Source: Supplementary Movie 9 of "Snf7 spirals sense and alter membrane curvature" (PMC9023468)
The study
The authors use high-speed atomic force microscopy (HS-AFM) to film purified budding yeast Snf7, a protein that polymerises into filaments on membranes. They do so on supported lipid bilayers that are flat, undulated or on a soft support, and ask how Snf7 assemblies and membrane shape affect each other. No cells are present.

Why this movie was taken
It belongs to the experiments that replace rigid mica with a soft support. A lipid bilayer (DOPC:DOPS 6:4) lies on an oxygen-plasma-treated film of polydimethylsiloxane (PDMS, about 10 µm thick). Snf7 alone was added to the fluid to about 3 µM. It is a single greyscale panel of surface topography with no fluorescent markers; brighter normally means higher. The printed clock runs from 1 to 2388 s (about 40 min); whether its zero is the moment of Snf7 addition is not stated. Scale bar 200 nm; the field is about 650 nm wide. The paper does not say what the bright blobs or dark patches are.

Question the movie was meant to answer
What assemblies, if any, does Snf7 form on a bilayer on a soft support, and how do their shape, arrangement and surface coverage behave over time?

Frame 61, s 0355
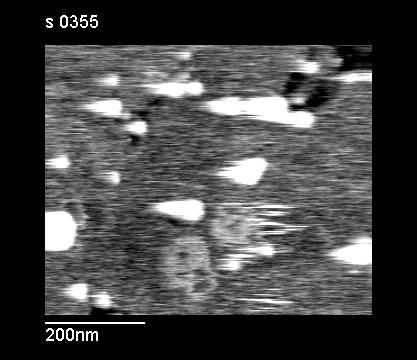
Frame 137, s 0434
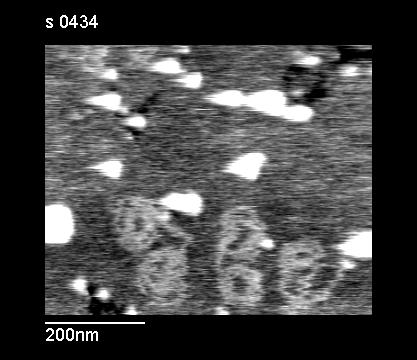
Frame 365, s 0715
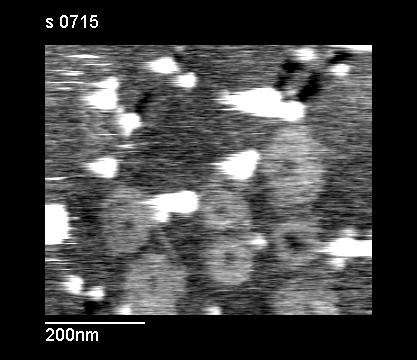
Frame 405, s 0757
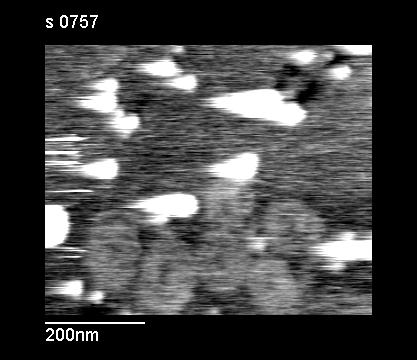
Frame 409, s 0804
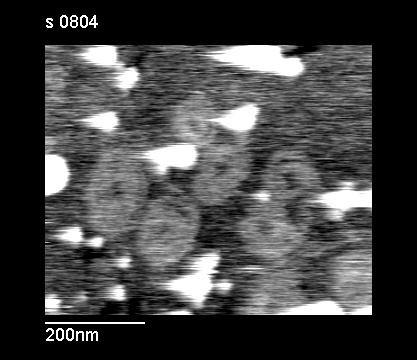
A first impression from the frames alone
Doublet links run along the outer flank of both spirals, as if the filament always bends to the same side. Seen: around 379-434 s the strands joining two discs mostly follow a common outer flank. The central pair shares an outer strand and the right pair lies inside one outline. Geometry: a filament whose curvature keeps one sign makes two volutes joined by an outer tangent, whereas an S-shaped crossing link needs the bending direction to reverse. Inference: these doublets may come from one polar filament with a fixed bending side, which would limit how a second spiral can form. The notes record the links but do not use their geometry. Resolution is marginal, and the oblique link near 858 s could be a crossing one.

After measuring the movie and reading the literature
Paired Snf7 spirals joined along one outer side
In two pairs of Snf7 spirals on a soft support, the joining strand runs along one outer side, as if the filament always bends the same way; the paper already reports and counts this for the same protein on mica.

The tests that limit this report come first. Brightness of the flank did not separate linked pairs from neighbouring discs with no visible link. No blinded classification was made, and the winding inside each spiral is not resolved. What remains is strands traced by eye.

Snf7 filaments on a bilayer curl into flat spirals that, when uncrowded, come in pairs. The first reader proposed that the strand joining a pair runs along one outer side, so that the filament bends one way along its length.

Two of the three named pairs show this. Among 36 enlarged frames, a strand runs down the image-right flank of the left pair in 11 and the image-left flank of the central pair in 8. I saw no link on the opposite flank and no clear S-shaped link, but the other frames show no strand or cannot be classified. These are repeated views of two doublets. In the best frame, 208, the discs stand apart, the right flank is bright (117 grey levels), and the left flank (56) and mid-gap (66) lie at background. The central pair's discs touch, so a crossing strand could hide there. The right pair's single outline appears in one frame only, and the strand near 858 s cannot be assigned.

The link lies right in one pair and left in the other. That is no contradiction: a C-shaped pair turned by 180 degrees looks so. 'Same side' means one bending sign along a filament, not a side of the picture.

On mica (Movie 7) the geometry is plainer. In three frames about 17 pair-views had a clear link, from at least seven pairs, all C-shaped. Rapid growth on PDMS (Movie 10) shows no resolvable links.

The source paper already makes the argument. Fig. 5b draws both geometries and reports no S-shaped doublets. From 1123 observations the authors conclude that the filament cannot switch curvature and keeps one face on the membrane. Fig. 6c shows this field without a link count, and the text likens its doublets to those on mica. The supplementary text adds nothing on links. Two traced PDMS doublets only extend a rule already reported.

A shared filament and its polarity are inference here. Polarity agrees with the parallel packing of Snf7 protomers, and left- and right-handed spirals side by side in cells are compatible with C-shaped pairs but do not test them.

Verdict: observation partly confirmed, interpretation supported mainly by the mica data, already in the source paper.

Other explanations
(1) Separate spirals pressed together, with a loose outer turn of one lying beside the other: about 20% for the pairs here. For: neighbours give similar flank asymmetry and partners rearrange. Against: a strand crosses an open gap in frame 208 and returns on the same flank in 11 frames (left) and 8 frames (central). (2) S-shaped links hidden where discs touch: about 5%. For: invisible when d/2R is near 1, as in the central pair. Against: none in open gaps, none in about 17 mica pair-views or in the paper's count. (3) Scan smear or blob artefact: about 5% for the left strand. Against: the strand runs across the horizontal scan streaks. The central pair's right flank is affected by a blob and is not used.

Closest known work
PMC9023468 (source, opened) is the nearest: same protein, same outer-tangent link, same one-sided-bending inference, counted on mica. It differs only in giving no separate link count on PDMS; what is left as new is 2 hand-traced PDMS doublets. PMC4720517 (Tang et al. 2015, search passages read): Snf7 protomers packed in parallel in a single-layer array with an exposed cationic membrane surface, consistent with a polar filament; no doublets in the passages read. PMC4073282 (cellular ESCRT-III spirals, search passages read): left- and right-handed spirals in one field, compatible with C-shaped pairs, whose two volutes wind oppositely, though it does not show such pairs in the passages read.

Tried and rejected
Flank brightness as a test: failed, because neighbours without resolved links gave comparable asymmetry. Averaging aligned pairs: blurred by blobs and disc rims. Winding sense inside each spiral: turns not resolved; needs the original HS-AFM data. The 858 s strand as a crossing link: unclassifiable. Movie 10 as a repeat: no links resolvable. A blinded classification was not done.

